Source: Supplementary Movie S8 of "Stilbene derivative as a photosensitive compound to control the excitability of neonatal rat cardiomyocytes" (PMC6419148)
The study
The authors grow confluent layers of ventricular heart muscle cells from 1-2-day-old Wistar rats, film their activity by optical mapping, and test how the trans and cis forms of c-TAB, near-UV light (365 nm) and washing affect excitation.

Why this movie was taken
It belongs to the set (S5-S11) on cis-c-TAB, which is c-TAB irradiated with UV before being added to the cells. From the file order it is probably the control recording, before any compound, of the series that continues with 50 µM cis-c-TAB, UV on the layer, and washout. The file has no label, so this is unsure. The cells are loaded with Fluo-4, a calcium dye that is brighter when calcium rises (grey scale, excited at 490 nm). Single panel, seen through a macro-view microscope. The methods give 50 frames per second; about half of the file's 1000 frames are distinct, so its true frame interval is uncertain. No clock or scale bar. Some experiments used electrical pacing; whether this one did is not stated.

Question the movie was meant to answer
What calcium activity, if any, does the cell layer show in this condition, and where and how does it change over time?

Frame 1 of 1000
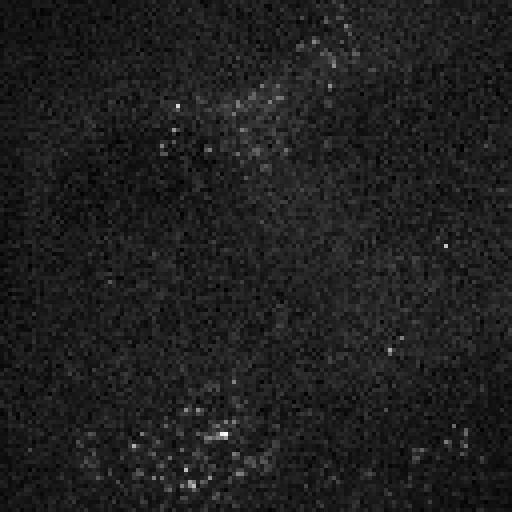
This is a sheet of neonatal rat ventricular heart muscle cells, joined by gap junctions so that it can act as one excitable tissue. In such layers, an action potential opens L-type calcium channels, the entering calcium triggers release from the sarcoplasmic reticulum, and current passing through the junctions excites the next cells. SERCA pumps and sodium-calcium exchange then clear the calcium. Fluo-4 reports that cytosolic rise, so a conducted beat should appear as a travelling front of brightness, started by a pacemaking cluster or an electrode. The series asks whether cis-c-TAB alters this excitation; this recording is probably the drug-free reference.

Two groups of cells near opposite edges have raised Fluo-4, each a cluster of bright points that are probably single cells or small groups at this coarse sampling. Fluo-4 is low and nearly even over the sheet between them, as expected of cells in diastole, between beats. The clusters could be one conducted wave entering the field and another leaving it, or two sites of local activity or calcium overload. One frame cannot separate these. A faint haze around the upper group is smoother than the cell signal and may be out-of-focus dye.

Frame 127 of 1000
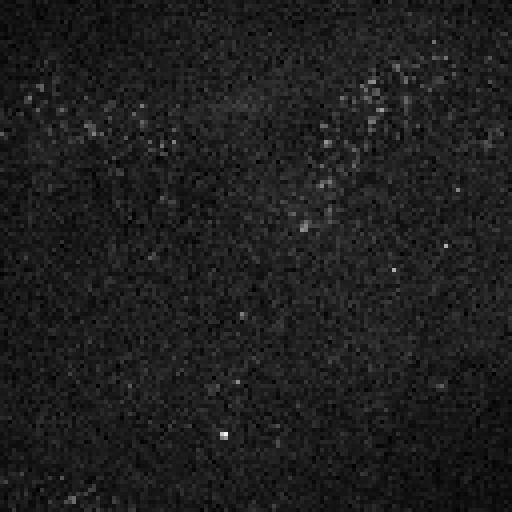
The layer is conducting: a calcium wave has travelled from the patch near the lower edge to the upper part of the field, so the cells are excitable and coupled by working gap junctions. The upper patch meanwhile left through the upper edge, so it was an earlier wave departing. New activity in the lower-left corner and along the lower edge suggests repeated excitation from a source there or just outside, whether pacemaking cells or an electrode.

The wave widened into a ragged front with the middle leading. The tip then stalled at mid-field, the flanks overtook it, and the front split into left and right arms. While the tip was stalled, activity from its shoulders curled back into the cells behind it, and these fired a second time about 40 frames after their first rise, most after Fluo-4 had fallen well down. This backward-moving echo died out after a short distance. Delay at the tip gave the cells behind it time to recover, which is how re-entry begins: block, a detour, and re-excitation of tissue short of the block (PMC11351629). Conduction in the middle is probably slowed by weaker coupling or unfavourable fibre alignment.

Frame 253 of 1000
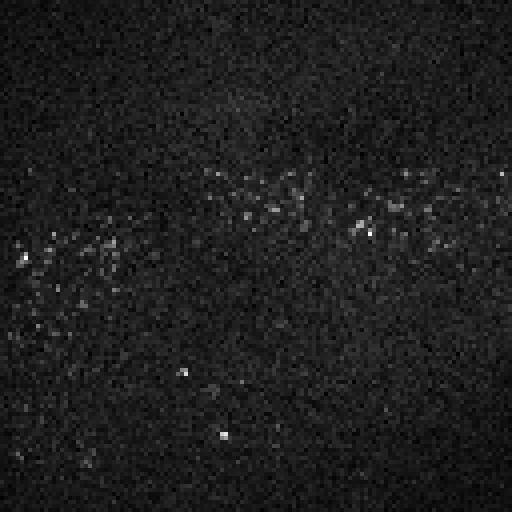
The layer finishes one conducted calcium wave and launches the next along a similar path, so its cells have recovered excitability. The arms of the first wave turned inward and invaded the upper middle, which rose last, before activity left through the upper edge. That late filling from the sides supports slow or blocked conduction there over simple loss of signal.

Meanwhile, Fluo-4 rose at several places along the lower edge, then in a central patch that spread into a peaked front. This staggered entry favours a source beyond the field over a single focus at the edge; pacing and re-entry both remain possible. The second front is now past mid-field, its left flank lagging and gaps between segments, probably because coupling or cell alignment is uneven.

Two compact spots lit behind the front keep rhythms of their own: one has risen about every 95 frames and the other about every 120, and the passing waves do not reset them. They are probably self-beating cells with little electrical contact with the sheet. In cultures with less connexin-43, cells tend to show their own intrinsic rhythm (PMC4452796).

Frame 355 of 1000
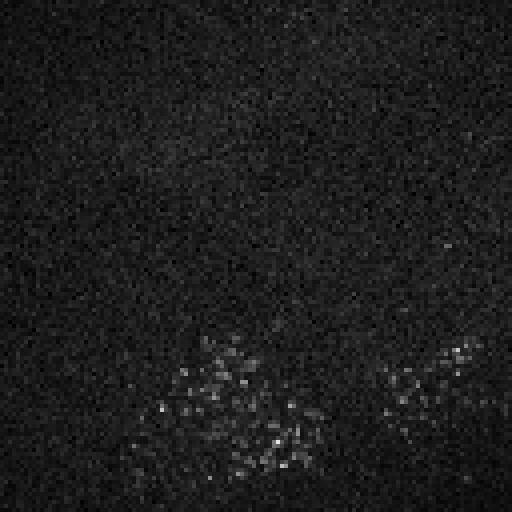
The layer completes its second conducted wave and begins a third along much the same route, so excitation is repetitive and most cells recover each time. The second front again split into left and right arms, but this time they did not invade the upper middle: cells there that rose near frame 190 stayed quiet as the wave passed on both sides. Only a small group near the upper edge stayed active after the flanks had gone quiet. The first wave had reached the upper middle late, so the second arrived there only about 80 frames afterwards. Incomplete recovery could therefore explain the failure, as well as poor coupling.

The third wave's entry is also staggered: Fluo-4 rose at the lower-left corner, then along the middle and right of the lower edge, before a central patch grew into a peaked front with a separate right-hand patch. This order suggests excitation sweeping along the edge from outside, as a distant focus, pacing or re-entry could produce.

Compact spots behind the second front faded gradually in place, as calcium decay in single self-beating cells would. One point barely changed and may be a fixed bright spot.

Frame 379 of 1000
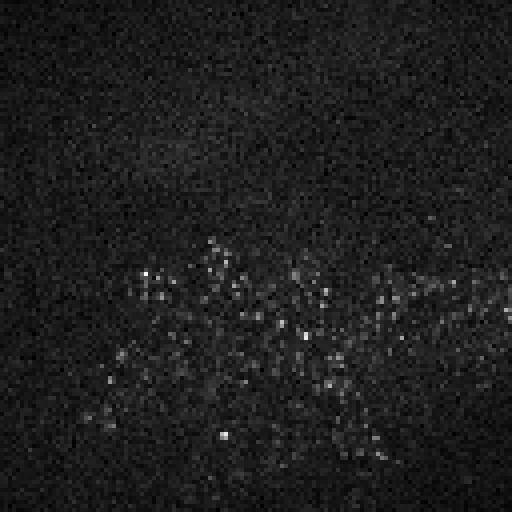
The third calcium wave gathers into one broad arch and conducts toward mid-field, so coupling is good enough for separately excited regions to join. The central patch and its right-hand neighbour both enlarged, and the quiet cells between them then raised calcium, bridging the two. Below that bridge, cells skipped at first were recruited as activity spread sideways and back toward the lower edge. The left flank also moved outward. So the patch now excites its own surroundings, whatever started it outside the field.

The middle tip pushed ahead in a burst, then hardly advanced, while its flanks continued to fill in. This is where the earlier fronts began to split, so current from the few active cells there is probably too weak to excite the poorly coupled tissue ahead quickly.

Fluo-4 is falling across the interior as those cells recover. One compact spot has newly brightened behind the front. It is on its fourth rise, at intervals of about 120 to 130 frames, so it is probably a self-beating cell and not release set off by this wave.

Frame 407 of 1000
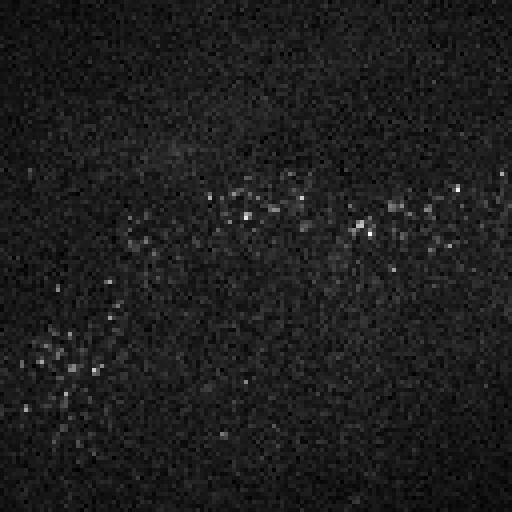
The third calcium wave conducts past mid-field while the cells behind it recover, with Fluo-4 falling to near baseline across the interior. The right side advances fairly steadily. The middle creeps at first, then moves ahead again, so conduction there is delayed, not blocked. The front has thinned from a broad arch into segments with weakly active gaps, as in earlier waves, which fits uneven coupling.

The left flank shows another delay: a thin line of active cells moved outward only slowly, then a broad patch beyond it lit almost together. Current probably built up slowly across a poorly coupled strip before exciting better-connected tissue, although a separate input from the left cannot be excluded.

The compact spot behind the front stayed bright, then faded in place. An isolated point near the left flank also flashed and faded without spreading, its fourth flash at about 104-frame spacing. Both are probably self-beating cells. Resting neighbours, if coupled to them at all, would drain too much current from one cell for it to trigger a wave.

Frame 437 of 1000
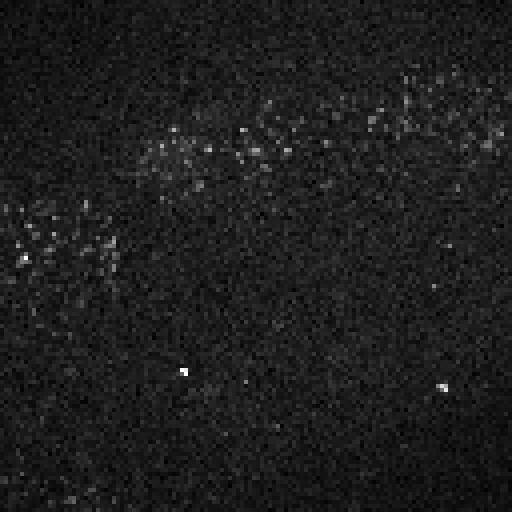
The third calcium wave continues toward the upper edge as unevenly conducting segments, the right arm covering nearly twice the distance of the middle. The left flank stalls, then advances in a burst, while a silent strip separates it from the middle. This again fits strong local differences in coupling.

Cells in the hazy upper-left patch flash as the front reaches them, so responsive cells lie there. The haze itself brightens slowly and steadily between beats, so it is not a calcium transient and may be out-of-focus dye.

Before its burst, the left flank also recruited cells back toward the lower edge, and activity now appears in the lower-left corner. This could look like the wave curling back. However, the corner has fired every 155 to 160 frames, while its delay after the left flank has shrunk from about 65 to 35 to 15 frames over three beats. A conducted curl should keep a more constant delay, so the corner is probably driven by something outside the field with its own rhythm.

Two compact spots behind the front switched on nearly together and persist without spreading. One repeats about every 96 frames and the other about every 175, so they are probably two self-beating cells coinciding by chance.

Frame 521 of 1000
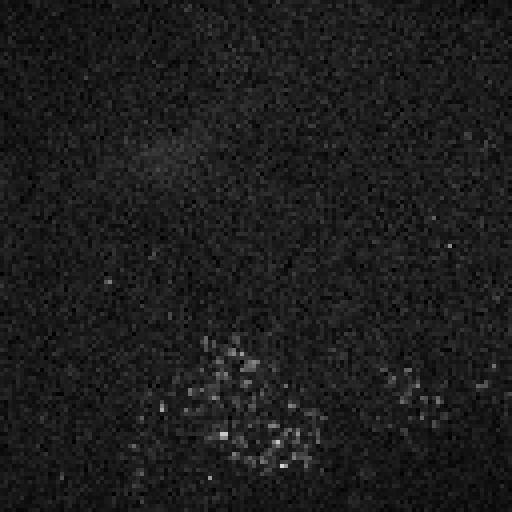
The layer finishes its third calcium wave and starts a fourth, again in regions that have recovered. The silent strip beside the left flank was recruited, joining flank and middle into one slanted front, so conduction there was delayed, not blocked. The right arm left first, and the upper middle, which the second wave had skipped, fired this time and stayed active late. A longer rest probably helped it.

The new wave repeats the previous entry order: the lower-left corner, then the middle and right of the lower edge, then a compact central patch that grew quickly into a peaked front, with a separate right-hand patch. The corner activity faded without starting a front there. This suggests excitation sweeping along or below the edge. The corner and the right of the lower edge recur every 155 to 160 frames, so a regular source outside the field explains the entry better than re-entry curling back from the left flank, whose own timing is different.

The two compact spots faded in place, each keeping its own rhythm, as separate self-beating cells would.

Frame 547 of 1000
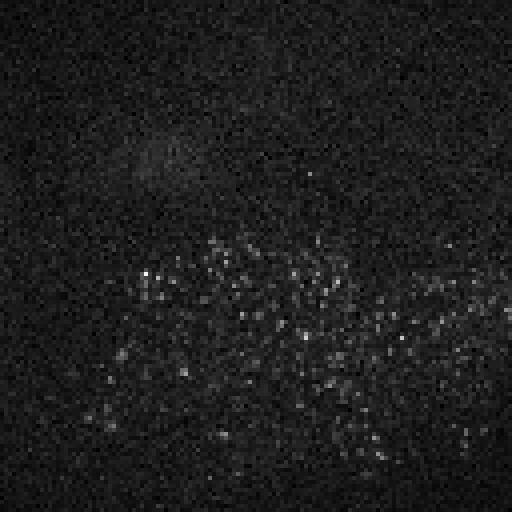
The fourth calcium wave rebuilds almost as the third did: the central and right-hand patches enlarge separately, then the quiet cells between them raise calcium and join them into one arch. The middle tip again jumps forward and then barely advances near mid-field while both shoulders fill in beside it. Repetition at the same site supports a lasting structural cause, probably weak coupling or unfavourable cell alignment, over incomplete recovery after one particular beat.

The wave also turns back, recruiting skipped cells below the bridge and along the left flank toward the lower edge. That keeps re-entry possible but does not show it, since no returning front closes a loop.

Fluo-4 falls across the interior. Two compact spots within the wave outlast their neighbours and then fade. They are the spots seen after earlier waves and keep rhythms of about 96 and 120 to 140 frames, so their overlap with this wave is probably coincidence, not slow calcium clearance after it. One isolated point ahead of the front also brightens without spreading, as it has about every 74 frames, and is probably another self-beating cell.

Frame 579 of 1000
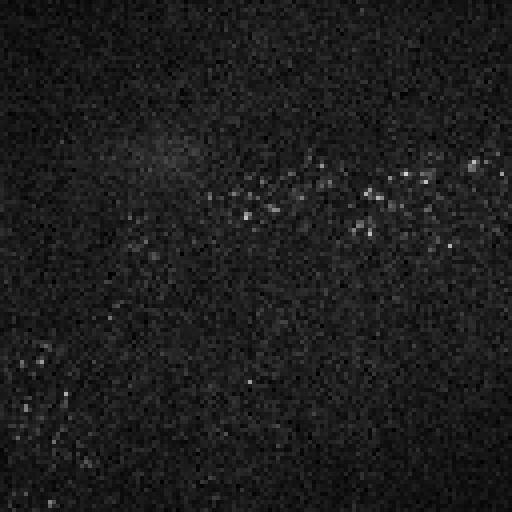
The fourth calcium wave is conducting into the upper half of the sheet while the interior returns to diastolic calcium, and it meets the same weak points as the third. Its right arm, behind the middle at first, surges level with it; a notch between them fills late, and both then move on as broken segments. The left shoulder dims and almost stalls, which fits too little current crossing a poorly coupled strip.

Toward the lower left, a thin line of active cells creeps outward and fades, so the barrier there is probably lasting. The patch beyond it lights from cells near the left edge and from its lower end, not from the line, and the lower-left corner lights at the same moment. In the first three waves the corner followed this patch, by less each time. The corner has kept its interval of about 158 frames, so input from outside the field has probably caught up with the wave and now helps to excite the left side.

A compact group at the former notch brightens after the front has passed, suggesting delayed excitation. One interior point stays bright throughout and shifts very slowly sideways, so it is probably a drifting speck, not a cell.

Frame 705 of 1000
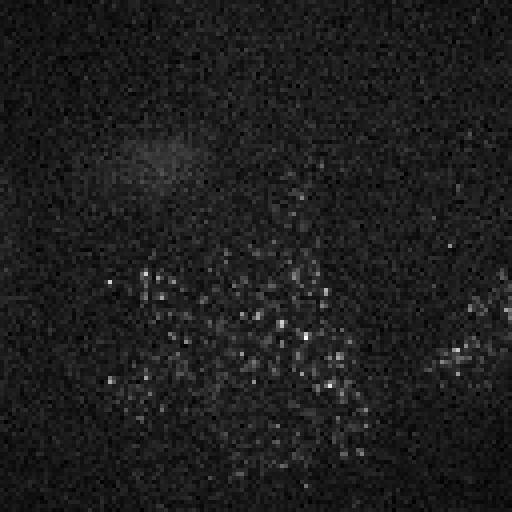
The layer finishes its fourth calcium wave, and part of it turns back into the interior. The left arm climbs the left side and rounds the hazy patch, while the tail of the right arm curls inward along the upper edge. The two meet in the upper middle, which had stayed quiet when this wave first passed. One branch leaves at the top; another appears below the patch and heads toward mid-field cells that this wave excited only about 90 to 140 frames earlier, sooner than the usual 160. These cells had recovered by then, probably because the slow detour gave their sodium channels and calcium release time to reset. This is genuine re-excitation by a returning front.

Meanwhile a fifth wave enters from the lower edge, roughly on schedule. Its central patch grows upward and merges with the returning activity, so Fluo-4 is now high across the interior, with a separate right-hand patch. The fronts probably extinguish each other where they meet, each facing refractory cells. The corner and lower edge had fired at their usual time before the returning front came near, so the return does not set the rhythm; a source outside the field probably does.

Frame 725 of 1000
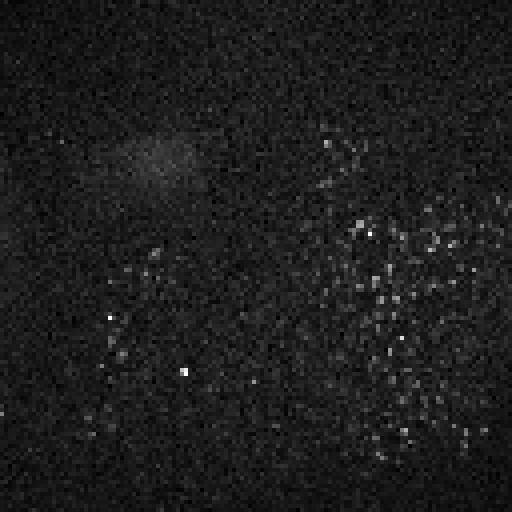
The fifth calcium wave absorbs the right-hand patch, and its two fronts appear to cancel where they meet. The central front spreads right while the patch spreads up and left, squeezing the quiet cells between them into a V that closes from below. Neither front then crosses the other's territory, as expected if each meets refractory cells. The joined activity continues upward on the right, while Fluo-4 falls across the centre.

This beat differs from the third and fourth: a narrow tongue of cells in the upper middle leads the right arm at first, climbing up and slightly right. The returning branch probably excited this region early, helping it past the usual mid-field delay, though the tongue's origin is uncertain.

The left flank again creeps outward as a thin, broken line, supporting a lasting barrier there. One compact spot switches on behind the front and persists without spreading; it is the self-beating cell that has risen about every 96 frames throughout, so this wave did not trigger it. No new returning front appears.

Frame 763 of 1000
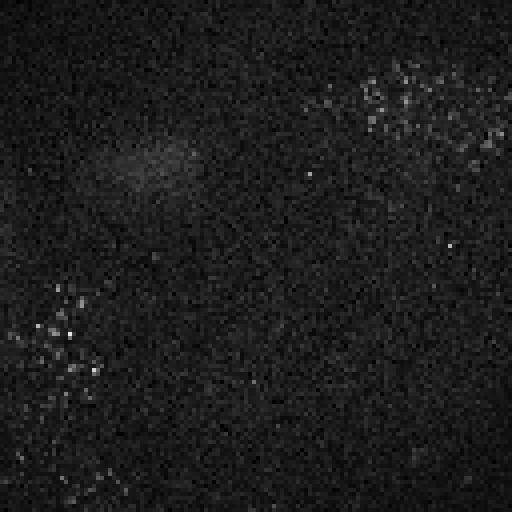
The fifth calcium wave divides into two activities travelling apart. The right arm clears toward the upper right as broken segments, while the narrow tongue weakens and passes to only a small group of cells farther up. Behind them the interior returns to diastolic calcium, so the tissue there is recovering.

On the left, the thin line of active cells fades largely in place. The lower-left corner then lights first, and activity spreads from it up the left side into a broad patch. In the first three waves this patch led the corner, in the fourth they rose together, and now the corner leads by about 10 frames. The corner has kept its spacing of about 158 frames, so the climb is probably started by its outside input, not by current crossing the poorly coupled strip. Another branch passes right along the lower edge, the same order that preceded each earlier entry. This fits a regular source below or beyond the corner, either a focus, an electrode or a hidden circuit.

The compact spot noted earlier fades in place without spreading, as a self-beating cell at the end of its own beat would.

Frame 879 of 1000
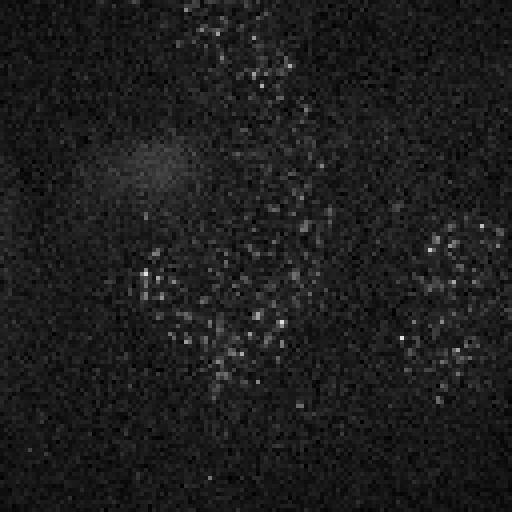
The usual entry fails, and the interior is excited by a detour instead. The right of the lower edge lights on time, about 160 frames after its last beat, but no central patch grows from it. In the four preceding entries the delay from this edge to the central cells lengthened from about 28 to 36, 40 and 50 frames. Lengthening delay and then a dropped beat is Wenckebach-type block, probably at weakly coupled tissue that recovers a little less before each beat.

The left branch, started near the corner in this beat, climbs the left side and passes through and above the hazy patch. It then rounds the patch's right side and sweeps down past mid-field as a broad front, while another part reaches the upper edge. The interior can accept it because the failed entry left it unexcited since the fifth wave. So one beat of the source may simply have reached these cells by a longer way; this need not be sustained re-entry.

A separate front enters from the right edge, which has also been excited about every 160 frames. Several compact spots flash in the lower interior and fade without spreading; they keep their own rhythms and are probably self-beating cells.

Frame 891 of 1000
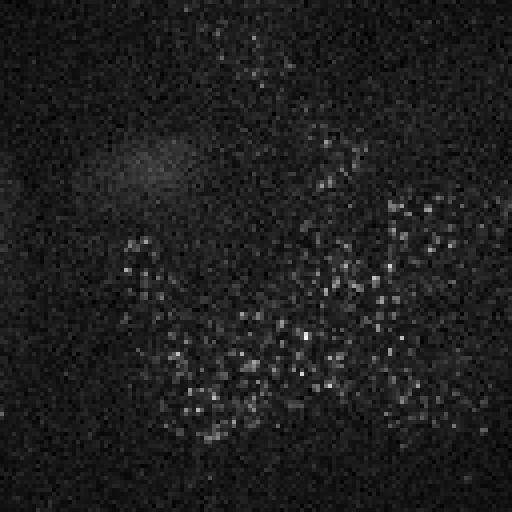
The detoured wave excites the lower interior from above, reversing the usual direction of conduction, so this tissue can fire again. Its front descends and spreads faster to the right, toward the lower edge where no central patch grew earlier. A broad front thus excites cells that the brief edge activity could not, which fits too little current at that entry, though extra recovery time may also have helped.

The right-edge front moves left more slowly and broadens downward. The two fronts now touch at mid-height on the right, with quiet cells still between them below. They will probably extinguish each other there, as in the fifth wave, but that is not yet visible.

Fluo-4 falls in the upper middle and behind the descending front as those cells recover. Small groups still advance at the upper right and outward on the left. Conduction downward through tissue that failed to conduct upward is one-way block, a condition for re-entry. However, these cells last fired about 220 frames ago, longer than the usual cycle, so this is a late beat by another route and not proof of a circuit.

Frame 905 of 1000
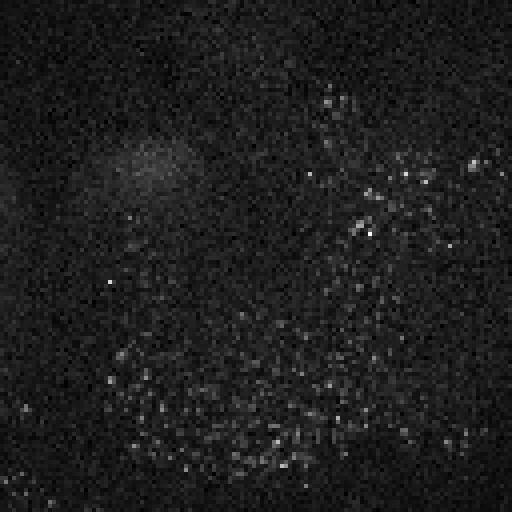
The detoured wave loses momentum as it nears the lower edge. Its front descends quickly at first, then hardly advances, while Fluo-4 falls across the interior behind it. Weak coupling near the edge is a likely cause, since the upward entry failed there too. Incomplete recovery is less likely: the edge cells flashed about 130 frames ago, and cells elsewhere in this layer have fired again sooner than that.

The descending and right-edge fronts have now merged. The quiet wedge between them filled, and neither front visibly continued into the other's territory, supporting the predicted mutual extinction. Activity persists at the upper right, where sparse groups recruit cells farther up and to the right, and a separate small group lights in the upper middle, so some excitation escapes that way.

On the left, a thin broken line of cells again creeps outward. Cells in the lower-left corner light before this line reaches them, with quiet tissue between, and exactly on their usual spacing of about 158 frames although the interior beat came late. That favours excitation arriving from an independent source outside the field. One isolated point near the left flank switches on without spreading; it repeats about every 104 frames and is probably a self-beating cell.

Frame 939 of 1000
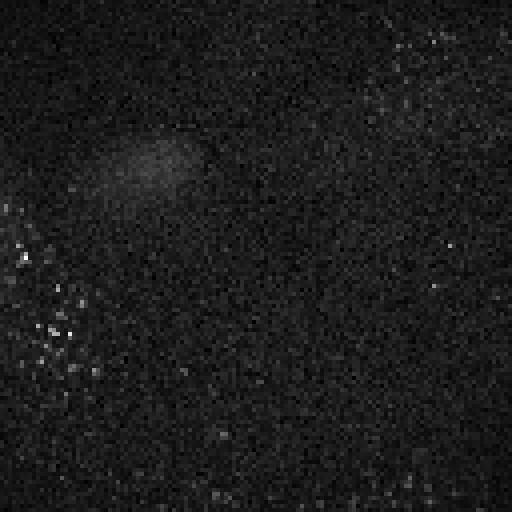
A new climb up the left side begins, the same detour as in the fifth wave. The thin line at the left flank pushes slightly upward and fades nearly in place, as expected at a poorly coupled barrier. Cells at the corner and lower left, which lit before the line or the lower-edge activity reached them, are recruited into a patch that moves up and outward to the left edge. The descending wave joins this activity along the lower edge. As in the fifth wave the corner leads, now by about 30 frames, so the outside input probably starts the climb and the descending wave adds to it. The interior has not visibly closed a loop through the left side.

The descending front slowed near the lower edge but was not blocked: cells there lit, and only sparse activity remains. The right of the lower edge fired at its usual time but met an interior that had only just been excited. The upper-right groups joined into a band that moved upward and is fading. Fluo-4 is low across the interior, so those cells are probably regaining excitability.

Two compact interior spots lit together without spreading and have faded; their rhythms, about 96 and 130 frames, differ, so they are probably separate self-beating cells.

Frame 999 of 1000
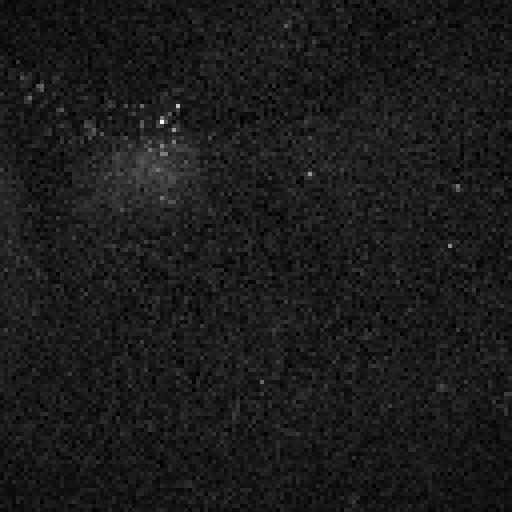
The layer sends excitation through the left-side detour again, but the movie ends before it could turn back into the interior. From the left edge, the active cells turn upward and inward to the hazy patch and split around its near side. The lower arm fades out below the patch, probably starved of current at weakly coupled tissue. The upper part lights cells in the patch and emerges at its upper-right rim, while another branch heads toward the upper-left corner.

A sparse group near the upper edge drifts from right toward the middle and fades, perhaps excitation turning back from the right arm. Fluo-4 is otherwise near baseline, and no new lower-edge entry has started; at the usual spacing none is due before the movie ends.

Several compact spots on the right light at different times and fade in place, as self-beating cells would; one point stays lit throughout and may be fixed.

The layer therefore conducts repeatedly through uneven tissue. The lower edge keeps a nearly constant beat of about 158 frames whatever the interior does, so a regular source outside the field, possibly pacing, is the more likely driver. Returning fronts re-excite parts of the interior but do not set this rhythm.

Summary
This sheet of neonatal ventricular muscle cells works as one excitable tissue. In such layers, gap junctions carry excitation between cells, each action potential triggers calcium release, and clearance then restores rest. Times are file frames, because the true interval is uncertain.

Five Fluo-4 waves entered the interior from the lower edge, one already present at frame 1 and the rest about 165 frames apart. They lagged at the same places, notably mid-field and the left flank (frames 379 and 579), probably because coupling or cell alignment is uneven. The first wave also sent a short echo back through mid-field cells, which fired twice within about 40 frames (near 45 and 85).

The lower-left corner and the right of the lower edge kept a steadier beat of about 158 frames throughout. The delay from that edge to the central cells grew from about 28 to 50 frames, and then the entry failed (frame 771 onward). The interior was instead excited from above, by a branch that had climbed the left side, and from the right edge (857-905). By frame 999 the left-side climb was repeating.

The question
The layer shows vigorous, repeated, conducted calcium activity, so it is excitable and coupled in this condition. Waves first rise from the lower edge toward the upper edge. The fourth wave partly turns back (about 641-693), meeting the fifth. The next beat reaches the interior only by the detour (879-905). The upper middle responds less often, missing the second wave completely.

The rhythm probably comes from a regular source outside the field (a focus, an electrode or a hidden circuit), because the lower edge stayed on time when the interior beat came late. Local re-excitation occurs, but no closed, self-sustaining loop is seen. The next movie in the set (S9) appears to show the same field, with matching texture and some of the same self-beating spots, but no conducted wave. That fits this recording being its reference. Without labels, the cause of that silence cannot be assigned to cis-c-TAB.

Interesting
1. Entry to the interior shows Wenckebach-type block: lengthening delay, a dropped beat, then excitation by another route. This matters because a reference layer already close to block would complicate reading drug effects. Confidence is fairly high for the timing and moderate for the cause. Pacing the same layer at slower and faster rates should abolish or worsen the block.

2. Conduction repeatedly falters at mid-field and the left flank. Weak coupling or unfavourable cell alignment would explain this, and the mid-field delay allowed the echo in the first wave. Confidence is fairly high that the sites are fixed, low on the cause. Staining the same layer for connexin-43, actin and fibroblasts, and pacing from several directions, could separate the causes.

3. Many compact spots flash with rhythms of their own (for example about every 74, 96 or 104 frames) that passing waves do not reset. They are probably self-beating cells poorly coupled to the sheet. Some still beat in S9, several of them more slowly, after conduction is gone. Confidence is fairly high that they are cells and not camera artefacts. Higher magnification, dye transfer between neighbours and voltage imaging would test whether they are uncoupled.

